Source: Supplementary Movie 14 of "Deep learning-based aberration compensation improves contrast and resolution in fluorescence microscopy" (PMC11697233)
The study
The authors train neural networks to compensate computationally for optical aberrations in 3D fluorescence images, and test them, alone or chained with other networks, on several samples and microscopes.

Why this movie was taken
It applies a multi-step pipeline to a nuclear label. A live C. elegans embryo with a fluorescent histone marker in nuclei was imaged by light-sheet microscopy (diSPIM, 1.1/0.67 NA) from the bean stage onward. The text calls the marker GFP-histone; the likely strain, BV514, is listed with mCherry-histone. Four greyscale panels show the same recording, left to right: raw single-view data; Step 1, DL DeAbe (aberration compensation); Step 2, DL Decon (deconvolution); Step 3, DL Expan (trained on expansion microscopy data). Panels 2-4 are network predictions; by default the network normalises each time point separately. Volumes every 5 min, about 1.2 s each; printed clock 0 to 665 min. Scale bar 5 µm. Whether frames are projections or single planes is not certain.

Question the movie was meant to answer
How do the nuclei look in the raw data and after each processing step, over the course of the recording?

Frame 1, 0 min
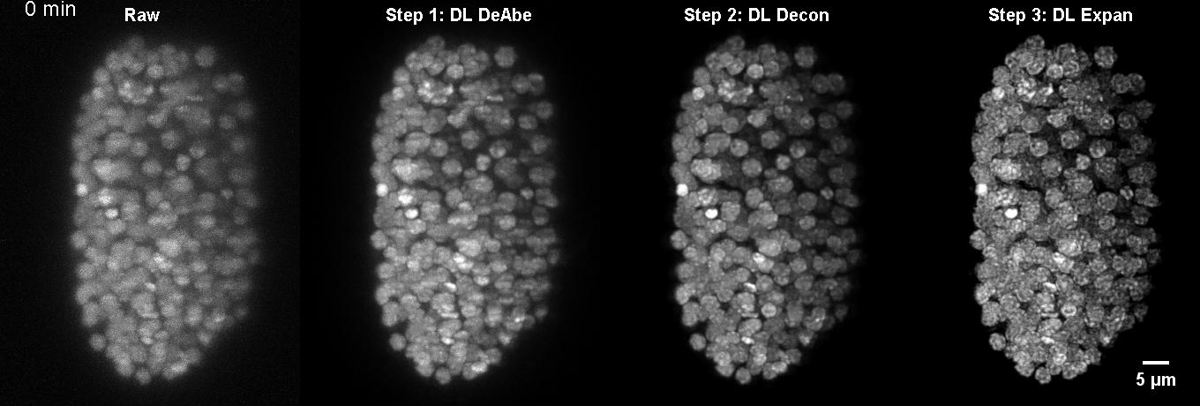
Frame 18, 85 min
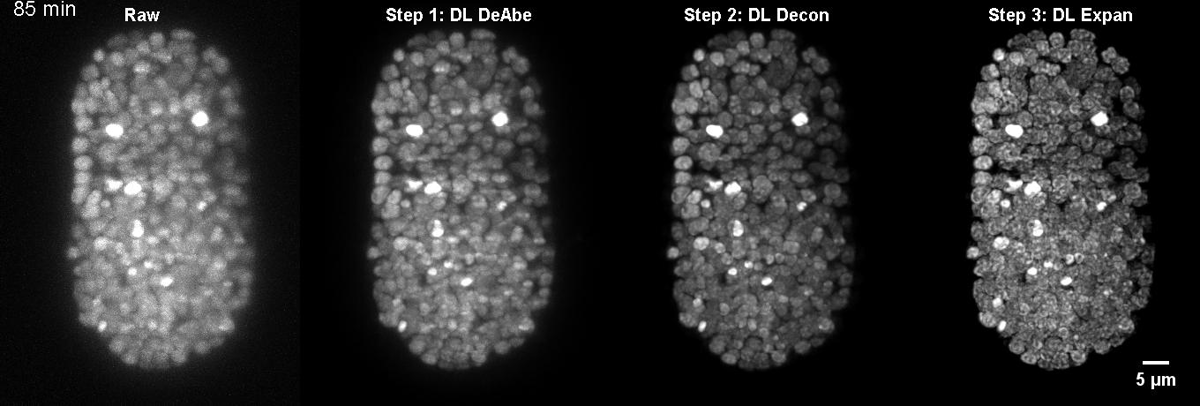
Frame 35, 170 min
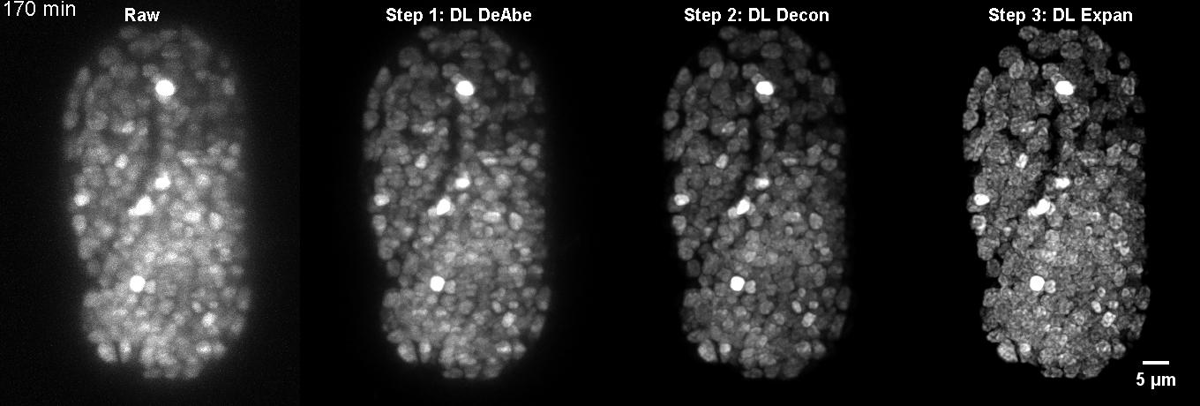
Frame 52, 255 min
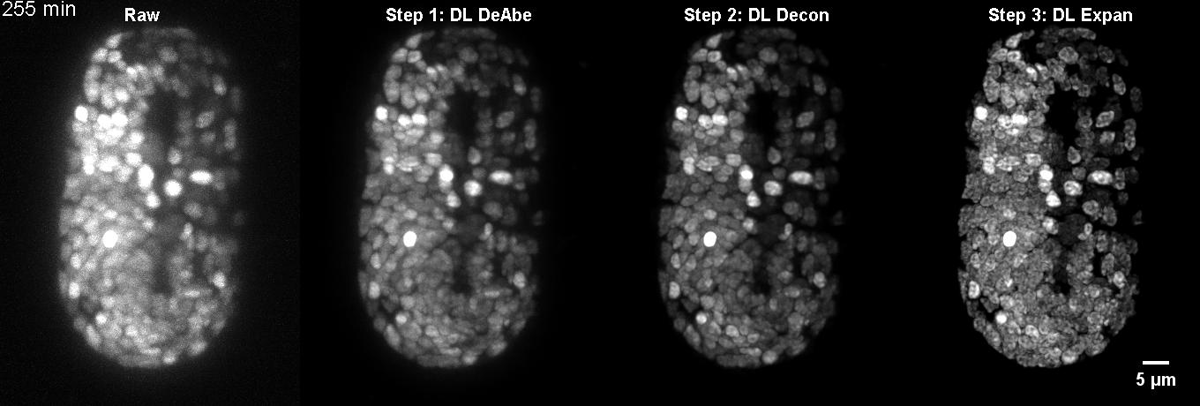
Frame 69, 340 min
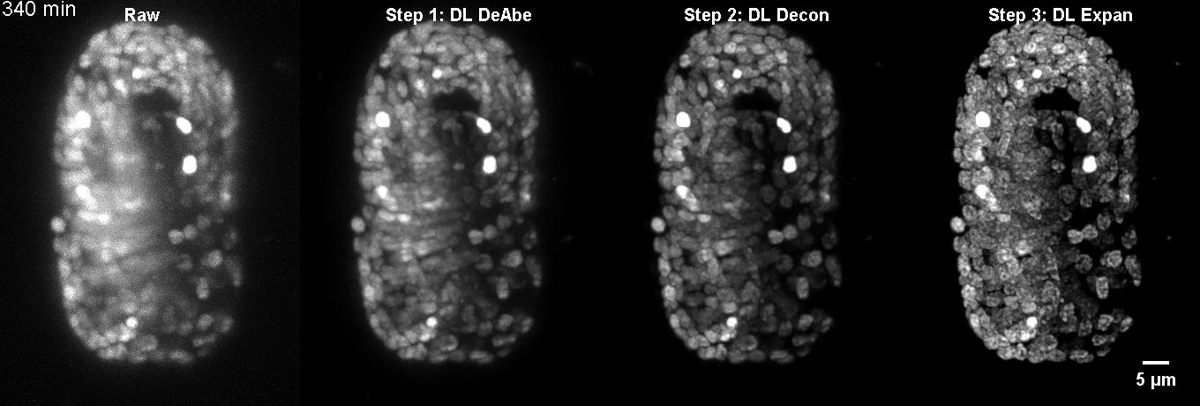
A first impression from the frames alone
A single nucleus gives rise to a lasting, very bright pair whose nuclei are not visibly smaller than their neighbours. Seen: a large nucleus, only moderately brighter than its neighbours, is present at 15 min near the site where clumped chromatin appears at 35 min. By 55 min two saturated bodies lie side by side. They separate to opposite flanks and stay bright for hours. In the raw view they are about the size of ordinary nuclei. Inference: compaction alone should shrink a nucleus, so these cells may hold more total histone marker, through stronger expression, less dilution or extra DNA. A failed chromosome segregation or a light-damaged but surviving lineage is also possible. The background does not explain the pair. Saturation and overlap limit any size judgement.

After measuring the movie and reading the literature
One worm-embryo nucleus yields two lasting bright nuclei
In one living worm embryo, a nucleus grew brighter, apparently divided left-right, and gave two nuclei of ordinary size carrying about twice the fluorescent histone signal of their neighbours for at least 80 minutes, for a reason that this movie cannot establish.

Three tests that this claim needs cannot be run here: 3D lineage tracing, integration in unsaturated stacks, and a DNA or cell-type marker in more embryos. What follows is 1 pair in 1 embryo.

A nucleus in the upper, probably tail-forming half brightens and apparently divides left-right at about 35-40 min. Touching lobes become two bodies that move roughly 15-17 µm apart by 80-110 min. At 5-min intervals, in probable projections, one mother is likely but not proven.

At 0-5 min the mother was only 1.1-1.2 times the neighbour median in fitted integrated signal. By 20 min it was 2.25 times, with no gain in area. The daughters are clipped in the display, so I fitted their profiles treating clipped pixels as unknown, and checked the fit by clipping 379 neighbour measurements on purpose. It inflated area by a median 14% and kept integrated signal within about 2% (10-90% range 0.87-1.08). Over 24 measurements of the two daughters from 55 to 135 min, the signal was a median 2.2 times neighbours (range 1.41-2.84), above the neighbours' 90th percentile in 23 of 24 and above all well-fitted neighbours in 18 of 24. Area was 1.09 times the median, about 0.96 after correcting for clipping. So shrinkage alone does not account for the brightness. Against this, a looser fit that kept poor neighbour fits put the pair only at the 64th-100th percentile and showed a larger clip bias on area, and my first estimate of at least 3 times was too high.

The pair is followed securely to about 135-140 min, when its excess was falling; the link to 200-205 min is not secure. At least two other nuclei also stay saturated.

The likeliest cause is more marker in this cell line (about 60%), by expression or dilution. That is inference. Published histone reporters vary by cell type and lineage, which makes uneven brightness ordinary. A twofold signal would also fit doubled DNA (about 15%), but area is ordinary and histone signal does not count DNA. Depth effects, condensation and two mothers remain minor rivals.

Movie 10, with the listed same nuclear transgene, shows no matching pair by eye, and the automated score could not separate the movies. A stereotyped cell type is therefore not shown. The paper gives conflicting marker names.

The paper does not report the pair; Supplementary Fig. 38 shows one time point. The nearest opened paper, PMC11549013, covers lineage-dependent marker level; only this unidentified pair is left as new.

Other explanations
1. Extra DNA (endoreduplication or an earlier failed division): about 15%. For: a signal near 2 times is what doubled DNA could give; patchy chromatin; a tail on one daughter at 50-55 min. Against: ordinary nuclear area; the mother was only 1.1-1.2 times at 0-5 min; histone signal does not measure DNA. Not testable here.
2. Depth or local background effect (projection, light-sheet attenuation, rotation): about 10%. For: the mother and pair may lie nearer the well-imaged side; no axial view exists for this movie; signal drops at 135-155 min as the embryo turns. Against: both flanks stay bright for over 80 min while other nuclei of the same region do not. 
3. Condensed, arrested or dying cells: about 8%. For: smooth saturated bodies; area bias from clipping. Against: excess integrated signal, ordinary area, persistence, orderly separation; small bodies differ. No corpse marker.
4. Different mothers or overlap: about 7%. For: sampling, projection, nearby divisions. Against: touching lobes then separate bodies in consecutive frames. 
Light damage: untested, no control.

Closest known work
PMC11549013 (opened by keyword passages): states that nuclear size and marker intensity vary across cell types and lineages, with significantly lower his-72 reporter expression in D, E and germline sublineages. Same: marker level depends on lineage. Differs: other promoter, dim lineages; no bright pair described. Left as new: only this particular unidentified pair in one embryo. 
PMC5874040 (opened by keyword): pan-nuclear his-72p::HIS-24::mCherry; nothing on a bright pair in the passages read. 
PMC4764590 (opened by keyword): nothing relevant in the passages read. 
PMC10978027 (not opened, abstract only): tissue-specific silencing of integrated transgenes. 
Searches cover titles and abstracts only.

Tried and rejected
Network artefact: rejected, raw panel measured. Shrinkage alone: not supported after censored fitting, although the looser fit left more doubt. Ordinary mitotic brightening: 2 of 2 followed plates fade in one frame. Uniqueness: rejected. Automated outlier ratio: top values 1.8-3.3 in Movie 14 and 1.9-3.2 in Movie 10, no discrimination, so absence in Movie 10 is visual only. Persistence to 200-205 min: not secure. My earlier at-least-3-times estimate: withdrawn for 2.2 times. Movie 11: sampled planes seen at one time point only. Cell identity: not assigned. Could not be run: unsaturated 3D integration, 3D lineage, DNA stain, corpse marker, axial view, more embryos.

